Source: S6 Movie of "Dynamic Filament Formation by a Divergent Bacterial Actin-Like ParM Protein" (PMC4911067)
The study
The authors rebuild the plasmid-partitioning system parMRC of the Staphylococcus aureus plasmid pSK41 in Escherichia coli. Its parts are ParM, an actin-like protein that can polymerise into filaments; parC, a centromere-like DNA site; and ParR, a protein that binds parC. They film ParM in living cells carrying different combinations of these parts.

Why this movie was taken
It is one of a series testing the contribution of each part. E. coli DH5α cells carry two plasmids: pSK9026, which expresses ParM fused to yellow fluorescent protein (ParM-YFP), and pSK9094, which carries parC and the par promoter but no parR, so ParR is absent. Cells were grown to mid-logarithmic phase. Single greyscale panel of a field of many cells; bright signal is ParM-YFP, and cell outlines are not separately marked. Widefield fluorescence, 100x oil objective, one image every 10 s for 5 min (31 frames), aligned afterwards to correct for sample drift in x and y. No printed clock or scale bar.

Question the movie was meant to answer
How does ParM-YFP behave over time in cells with parC but without ParR?

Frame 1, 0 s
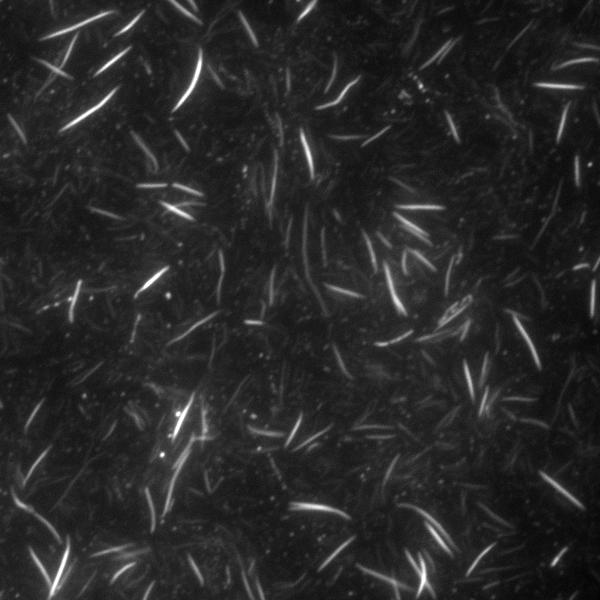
Type II plasmid partitioning uses three parts: ParM, an actin-like ATPase that polymerises; parC, the centromere-like DNA; and ParR, the adaptor that binds parC and links it to ParM. In the best-studied relative, plasmid R1, ParM filaments grow and collapse unless ParR-parC complexes stabilise their ends, and the elongating filaments push sister plasmids toward opposite cell poles. These E. coli carry parC but no ParR, so ParM should have no known bridge to the DNA. The experiment asks whether ParM-YFP still polymerises, and whether its polymers grow, shrink, move or persist over minutes.

At the outset ParM has already assembled: many cells hold a long, straight or gently curved fibre, probably running along the cell's long axis, though the cell outlines are not marked. Polymerisation therefore does not require ParR here. The brightest fibres are probably bundles, since widefield imaging cannot resolve single filaments, and one thick fibre in the close-up seems to fray into two strands at one end. Assembly varies between cells: some fibres are dim, perhaps from lower expression or lying out of focus, and some signal is in compact foci, possibly short polymers or aggregates. One frame cannot distinguish stable fibres from ones turning over.

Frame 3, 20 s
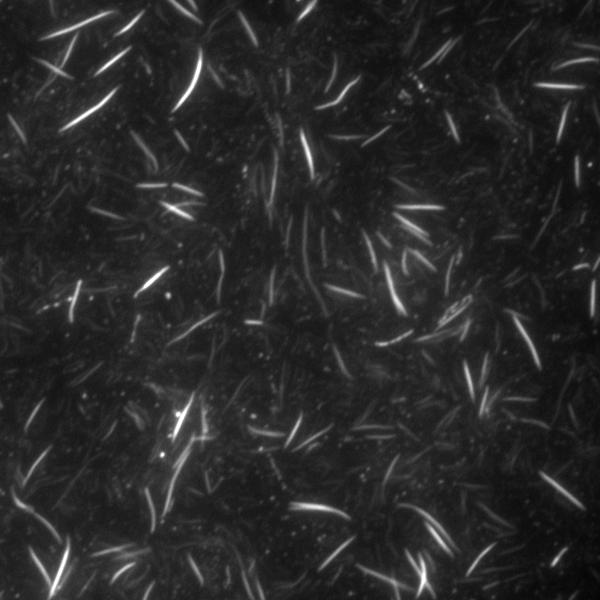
The ParM bundles hold their length over these 20 s, with no clear growth, shrinkage, sliding or collapse. The frayed bundle keeps both its split end and its curved end, and neighbouring fibres keep the same spacing and angles. Fibre brightness is also nearly unchanged, typically within a few per cent, so neither heavy photobleaching nor a large loss of subunits is under way.

This is informative because purified R1 ParM filaments, when not capped by ParR-parC, can grow and then collapse within tens of seconds. Such swings are not visible here at the level of whole bundles. Lateral contacts between filaments probably help by holding subunits in place and averaging out gains and losses at individual ends. The YFP tag or a high ParM level could also favour stability. However, uniformly labelled fibres would look the same if subunits were exchanging in balance, so constant length does not prove that ParM is static. Twenty seconds is also too short to exclude slow turnover.

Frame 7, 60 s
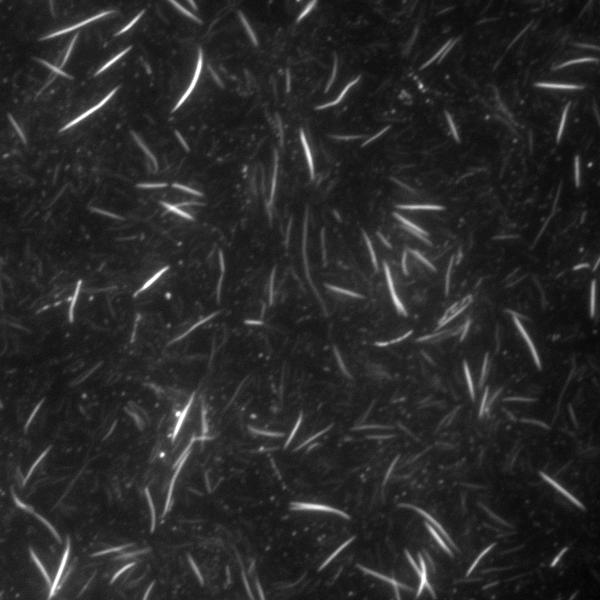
The ParM-YFP bundles remain stable through the first minute: none clearly grows, collapses, breaks or slides, and the fibres hold their places throughout. A minute covers several rounds of the growth and collapse described for unstabilised R1 ParM, so ParR-parC capping is becoming less likely as a requirement for keeping these bundles intact.

Most compact foci also stay put, including those beside the brightest fibre and those in a beaded row. Small, free ParM oligomers would diffuse away between images, so these foci are probably larger assemblies or are held in place. Not every focus is fixed: two faint ones below the frayed bundle each shift by up to about their own width, as small, loosely held assemblies might. Bent bundles keep their curvature, probably because the cell envelope or lateral filament contacts constrain them. Low ATP turnover in the imaged cells could also slow disassembly, and this movie cannot separate that from intrinsic bundle stability.

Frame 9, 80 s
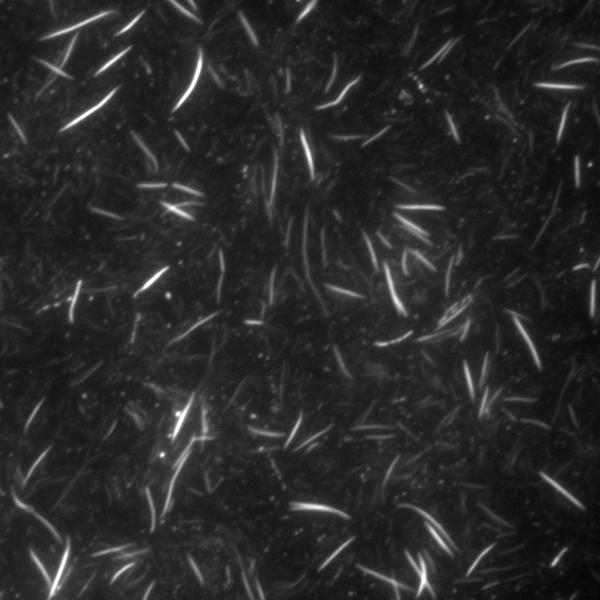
The ParM-YFP bundles neither lengthen nor shorten visibly between 60 and 80 s, and both ends of the brighter fibres stay in place, as does the frayed bundle's split. This also argues against strong treadmilling, in which subunits join at one end and leave at the other, because a bundle of like-oriented filaments would then creep along the cell at constant length. Bundles of oppositely oriented filaments could hide such flux, so it is not fully excluded.

Smaller assemblies are freer. The two faint foci below the frayed bundle close the gap between them to about half, mostly within one 10 s interval, while the bundle above them stays still. They are probably small ParM polymers or aggregates, and ordinary diffusion could explain the move.

Widefield optics blur an end over roughly 0.2 µm. A steady change smaller than that over these 80 s, on the order of one subunit per second per filament, would go unseen. Any net growth or loss is therefore probably slow, consistent with ParM-YFP persisting without ParR. The movie still does not show whether parC contributes, since without ParR it has no known way to contact the filaments.

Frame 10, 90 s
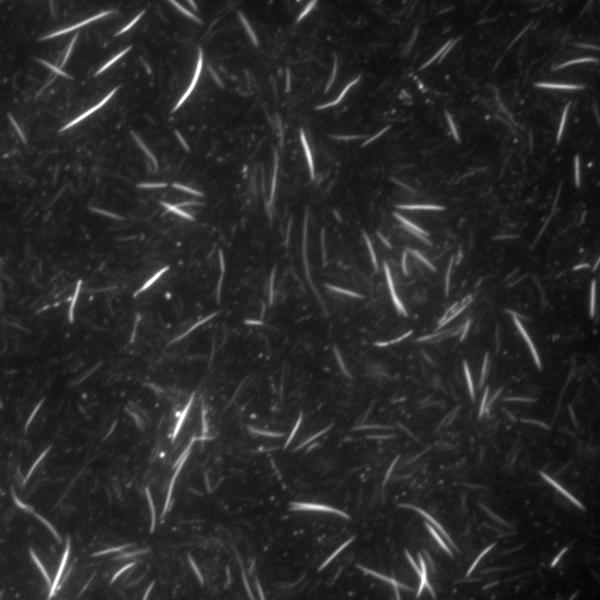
ParM-YFP polymers again hold steady from 80 to 90 s: the bright bundles keep their ends, curvature and spacing, and no new fibre clearly appears. Some of the faintest fibres look slightly sharper or weaker, but they do so without an end advancing or retreating, so a small focus shift explains this better than assembly or loss.

The dim fibres are a useful test of the idea that bundling hides the behaviour of individual filaments. If they are dim because they contain fewer filaments, a collapse would be harder to mask, yet the in-focus dim fibres persist alongside the bright ones. This hints that stability does not depend on very thick bundles, although some may simply be thick bundles lying out of focus. The paired, beaded strands also keep their pattern, so their neighbouring assemblies are neither merging nor separating visibly. Balanced subunit exchange remains possible.

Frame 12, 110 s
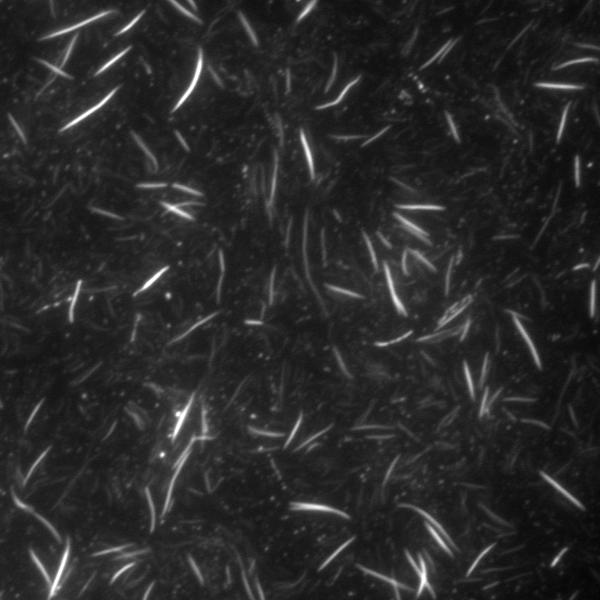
ParM-YFP bundles remain assembled and in place from 90 to 110 s, with no clear growth, collapse, sliding or breakage. Their brightness and sharpness also stay the same, so there is no sign of subunit loss.

The frayed bundle adds a clue about lateral contacts: its strands have neither zipped together nor peeled further apart for nearly two minutes. If the split lies within one bundle, freely mobile filaments that attract each other would be expected to close it, so the strands are probably held in position by their stiffness, crowding or the cell envelope. Lateral contacts may still stabilise the joined part, but this movie does not show bundling in progress. The assembly that produced these fibres evidently happened before filming, and without ParR most of the visible polymer now appears close to steady state, with balanced subunit exchange still possible.

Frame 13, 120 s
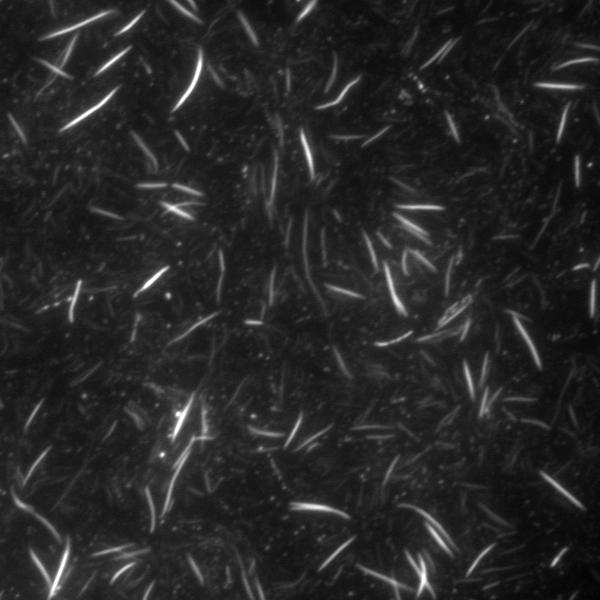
ParM-YFP bundles stay assembled between 110 and 120 s, with no end advancing or retreating and no general change in brightness. A faint focus lying beside one short fibre, near the edge of the field, is creeping along that fibre's flank while the fibre itself stays still. It is probably a small ParM assembly free to move inside the cell, although its link to the fibre is not shown.

Two bundles lying almost end to end, with a narrow dark gap between them, add a small clue. Neither grows into the gap, and the two do not join. They may sit in neighbouring or recently divided cells, where envelope would separate them, but without cell outlines this is a guess. If they share one cell, their facing ends are neither elongating nor annealing at a visible rate. Either way, two minutes without ParR have brought no visible net disassembly of the bundles, although balanced subunit exchange within them is still possible.

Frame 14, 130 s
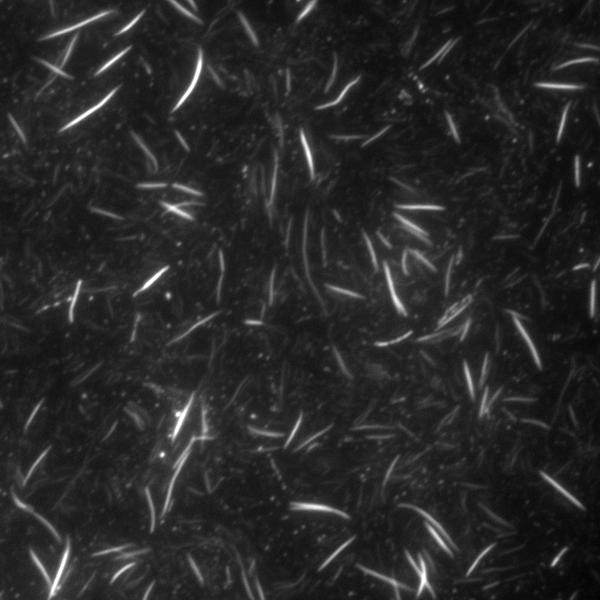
ParM-YFP stays in its bundled form from 120 to 130 s: the bundles keep their ends, bends and spacing, including the long, thin, kinked fibre, and no new fibre clearly appears. The clearest change is in a small assembly: the faint focus creeping along one short fibre makes its largest step yet, to a place near that fibre's end. The fibre does not grow or bend as it passes, so this looks like transport or diffusion of a small particle and not polymerisation of the bundle.

The space around the bundles adds a clue about the unassembled pool. Free ParM-YFP would spread through the cytoplasm and light up a cell-shaped haze, yet the bright bundles lie in dark surroundings with no obvious cell body around them. Most labelled ParM in those cells is therefore probably in polymer, leaving few free subunits to fuel fast growth. No haze builds up beside a bundle either, as would be expected if much of it were dissolving. This fits polymer near steady state without ParR, where a small free pool balances slow loss from the filaments. The display contrast could hide a weak haze, and a small pool does not exclude subunit exchange.

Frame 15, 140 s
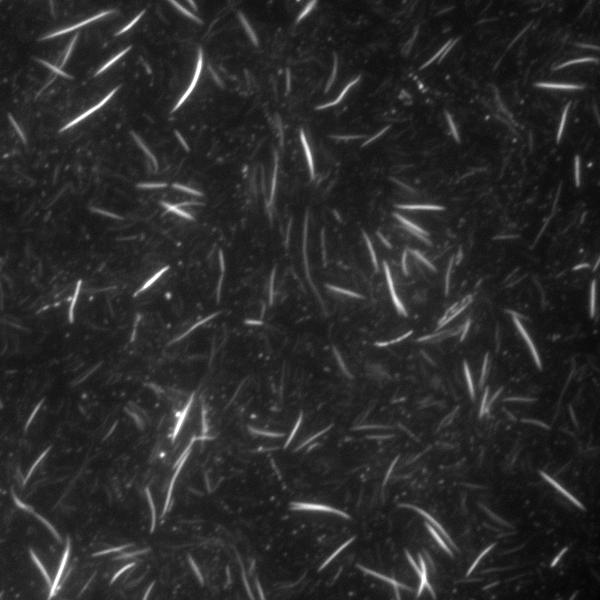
ParM-YFP bundles neither collapse nor visibly grow from 130 to 140 s. Ends, bends and the frayed bundle's split all stay put, and the bright foci keep their places. The focus that had been travelling along a short fibre now stops near that fibre's end, as though trapped there.

The number of cells now makes this stability more telling. Roughly 80 fibres are clear enough to follow, and none has visibly disappeared in 140 s. If collapses were random and independent, seeing none would put a bundle's average lifetime probably at tens of minutes or more, far beyond the tens of seconds described for uncapped R1 filaments. That approaches an E. coli generation, so a bundle could plausibly outlast the interval between divisions, although no division is followed here. The estimate covers whole-bundle collapse, not subunit exchange or the loss of single filaments inside a bundle. No new fibre clearly appears, so nucleation of bundles is also rare, as a small free ParM pool would predict. One small focus does become distinct among the faint ones, but it could have moved into focus.

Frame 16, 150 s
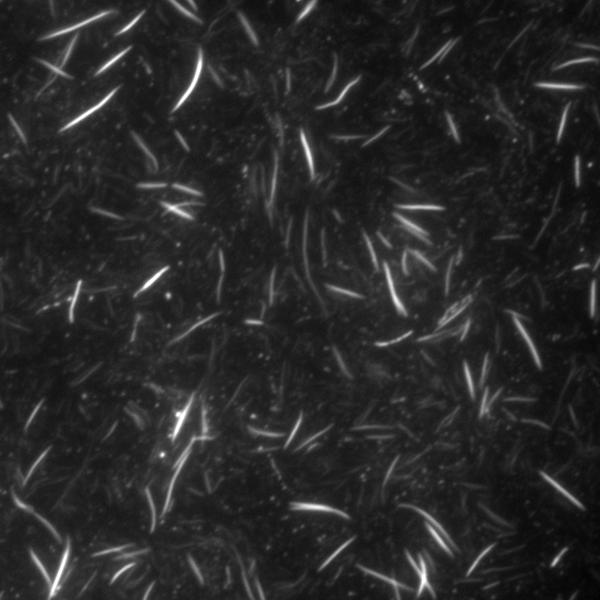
ParM-YFP bundles remain assembled from 140 to 150 s: none clearly grows, shrinks, slides or breaks, and no new fibre appears. Two crossing fibres keep the same angle and crossing point, so they are neither zipping into one bundle nor pulling apart. They may simply lie in overlapping cells, where ParM filaments could not touch.

Halfway through filming, the earlier comparison with R1 needs a caution: R1 ParM may be the wrong benchmark, because purified pSK41 ParM has been reported to form single-stranded filaments without R1-style dynamic instability. The persistence seen here could therefore come partly from the filament itself, with bundling and the YFP tag as other possible contributors.

Static bundles also show no sign of a pushing motor. To move DNA, ParM would probably need ParR both to attach parC and to let subunits add at the attached end, but this movie does not track the plasmid.

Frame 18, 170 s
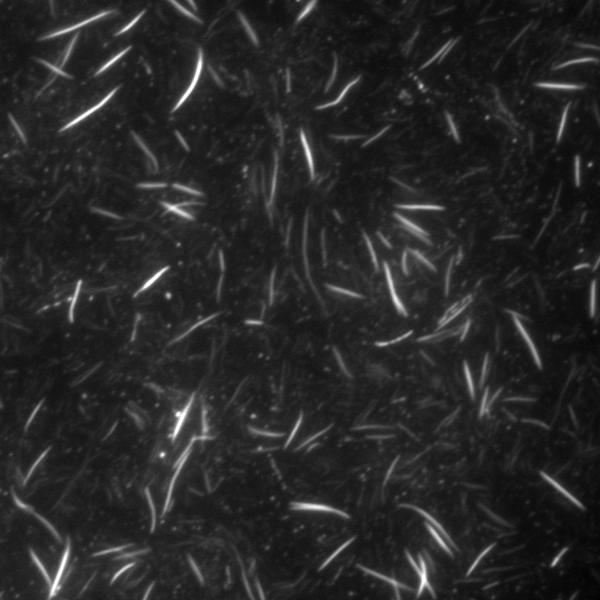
ParM-YFP bundles stay assembled from 150 to 170 s, with no visible net growth or loss and no sliding. In the close-up, the frayed bundle keeps its split and the foci beside the brightest fibre have not moved.

The short bundles help to show what limits length. If ParM kept adding subunits until a fibre met the cell poles, short fibres with room ahead should still be extending. The short, bright fibre above the frayed bundle keeps its length, as do the long ones. This fits a limited supply of free ParM, or filament ends that add and lose subunits at equal rates, better than the poles alone stopping growth. The short fibre could instead fill a small cell or lie tilted out of the focal plane, and cell outlines are not available to check. Either way, parC without ParR brings no visible elongation in this interval.

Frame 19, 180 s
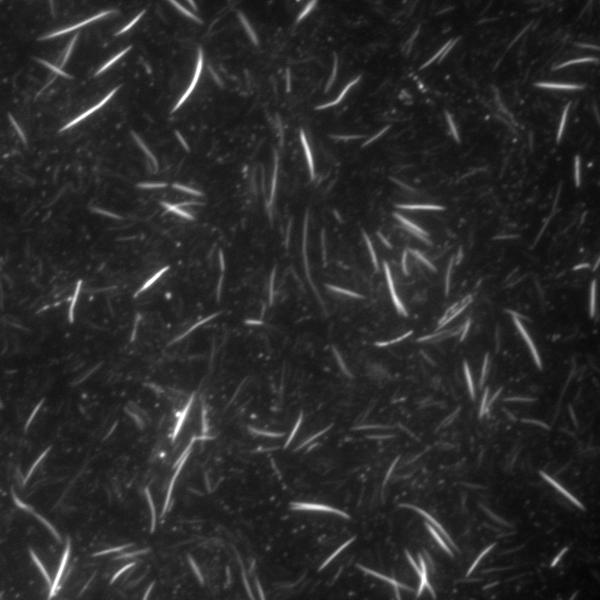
ParM-YFP bundles again keep their lengths, bends and positions from 170 to 180 s, with no visible net growth, collapse or sliding. Faint and bright fibres alike keep nearly the same brightness, so there is no sign of disassembly.

Three minutes without drifting is itself a clue to how the bundles are held. A loose rod a few micrometres long would be expected to wander along its cell through thermal motion, yet the bright bundles and the foci beside the brightest one do not visibly shift relative to their neighbours. A few faint foci have moved in the same time, so the preparation does not freeze everything: it is the large assemblies that are held. ParM bundles are therefore probably wedged against the envelope, or trapped by the crowded cytoplasm and nucleoid, which is known to restrict large assemblies strongly. Such confinement would need no ParR-parC anchor. It also means that lack of movement says little about polymerisation: fixed end positions show that net subunit gain or loss is small, but balanced exchange would still go unseen.

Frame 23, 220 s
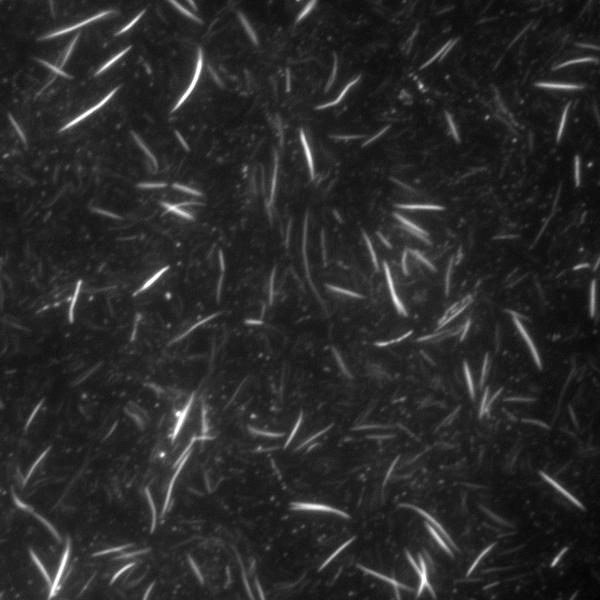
Most ParM-YFP bundles show no visible net growth, shrinkage or sliding from 180 to 220 s, but one pair of strands spreads. In the long fibre beside the brightest bundle, two strands overlap side by side; near 200 s one steps sideways and the gap between them widens by about a tenth. Neither lengthens, and the nearby bright foci stay in place. The strands may be parting within a loosened bundle, or belong to neighbouring cells that shift slightly. Both ends of the bright fibres and the frayed bundle's split hold, so ParM remains polymerised without ParR.

The cells' own growth now deserves attention. E. coli doubling every 30 to 40 min would lengthen by about 7% in 220 s. If the cells are tightly packed, they should push each other aside, yet fibres across the field keep nearly the same spacing. The cells may therefore be growing slowly under the coverslip, perhaps with reduced metabolism, or lie too far apart to push. Slow metabolism would strengthen the earlier concern that low ATP turnover helps to preserve the bundles. Without cell outlines or a growth measurement, this remains a guess, and balanced subunit exchange is still possible.

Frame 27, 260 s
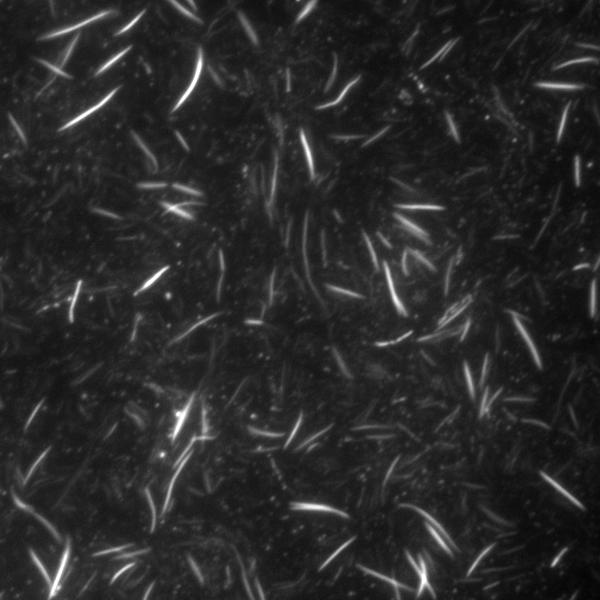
ParM-YFP bundles remain polymerised from 220 to 260 s, with no visible net growth, loss or breakage. The side-by-side strands beside the brightest bundle open further: between 250 and 260 s the same strand steps sideways again, leaving a clear dark gap. The partner strand barely moves. This rearranges existing polymer without adding or removing length. The short, bright fibre and the frayed bundle in the close-up keep both ends in place.

The longer record tightens the earlier limit on net turnover. A steady end movement of more than about 0.2 µm over 260 s should be noticeable on the sharp fibres, so net gain or loss is probably below a few tenths of a subunit per second per filament. Newly made ParM need not break this limit: if cells double in 30 to 40 min, new synthesis would lengthen a 3 µm bundle by only about 0.3 µm in this time, and some could thicken it instead. ParM assemblies without ParR therefore look long-lived, but distinguishing held subunits from balanced exchange would need photobleaching of part of a bundle.

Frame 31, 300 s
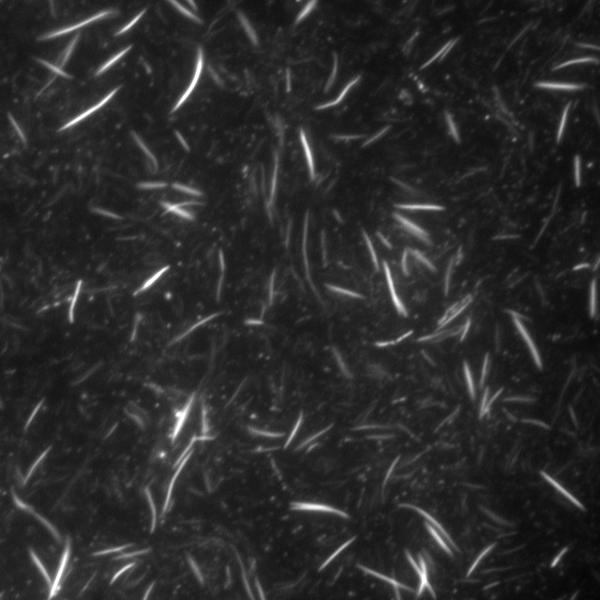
ParM-YFP ends the five minutes as it began, in assembled fibres that show no visible net growth, collapse, breakage or sliding from 260 to 300 s. Many fibres and foci broaden together near the end without losing overall brightness, which fits a focus change and not subunit loss. The frayed bundle keeps its split, the strands that spread apart earlier stay apart, and the foci beside the brightest fibre stay put.

For the question asked, ParM forms long-lived polymers in cells with parC but no ParR, so neither assembly nor persistence over minutes needs the adaptor. With roughly 80 fibres followed for 300 s and no clear loss, the average bundle lifetime is probably over an hour, if losses are random and independent.

ParR may be needed to couple ParM to parC or to make it dynamic, but this movie cannot show either. Cells lacking parC would test whether parC matters. Cells with ParR, filmed identically, would test whether ParR changes the dynamics; moving filaments there would also argue against poor cell health as the cause of this stillness.

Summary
In plasmid pSK41, ParR binds parC and is thought to link it to ParM, whose polymerisation helps partition plasmid copies. Without ParR, ParM has no known bridge to parC, yet by 0 s ParM-YFP had already assembled into straight, curved or kinked fibres, the brightest probably bundles. From 0 to 300 s the well-focused fibres kept their ends, bends and positions. The frayed bundle stayed split, and no bright fibre clearly grew, collapsed, broke or slid.

The stillness is not complete. Two faint foci below the frayed bundle moved, closing to about half their spacing between 60 and 80 s. Another travelled along the flank of a short fibre and stopped near its end by 130 to 140 s. Two strands lying side by side in a long fibre spread apart in small steps near 200 and 260 s. None of these changes lengthened or shortened a bundle. Fibres broadened together towards 300 s without net dimming, which fits a focus change. Most visible polymer therefore seems near steady state, although balanced subunit exchange would be invisible.

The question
With parC but without ParR, ParM-YFP forms fibres that persist for at least five minutes with little visible net change. The 0 s frame shows that assembly does not require ParR in these cells, and the 90, 130, 180 and 300 s frames show the same bright fibres with matching ends and bends. The movie answers the question clearly for persistence of bright bundles, but only partly for ParM dynamics. It cannot reveal subunit exchange, single filaments, or tip changes below about 0.2 µm, and focus limits the reading of faint fibres.

Companion movies from the same study supply some of the missing comparison. With ParR and parC, ParM-YFP forms thinner, shape-changing structures, so it can move under the same imaging interval. With neither part, fibres are as still as here, so the stillness needs no parC. In a bleaching movie without both parts, bleached stretches showed almost no recovery over about three minutes. This suggests held subunits, although these parC-only cells were not bleached here. Plasmid positions are not shown.

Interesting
1. Two side-by-side strands beside the brightest bundle spread from 0 to 300 s by roughly a quarter to a third of their spacing, mostly in steps near 200 and 260 s. One moved while its partner stayed. A bundle may be loosening, or neighbouring cells may have shifted. I am confident of the separation, not its cause. A membrane dye would show whether both strands share a cell.

2. One assembly consists of paired, beaded strands forming a narrow, ladder-like outline rather than a solid bundle. ParM may line the envelope or be excluded by the nucleoid. The pattern is clear and its cause uncertain. Super-resolution imaging with membrane and DNA stains would test this.

3. Compact foci behave in two ways: those beside the brightest fibre stay throughout, while a few faint ones move or become distinct. They could be aggregates, short bundles seen end-on, or trapped polymer, with only the smaller ones free to move. I am confident of the behaviour, not what they are. Faster imaging would separate diffusion from transport, and an untagged or monomeric-fluorophore ParM would show whether YFP causes them.

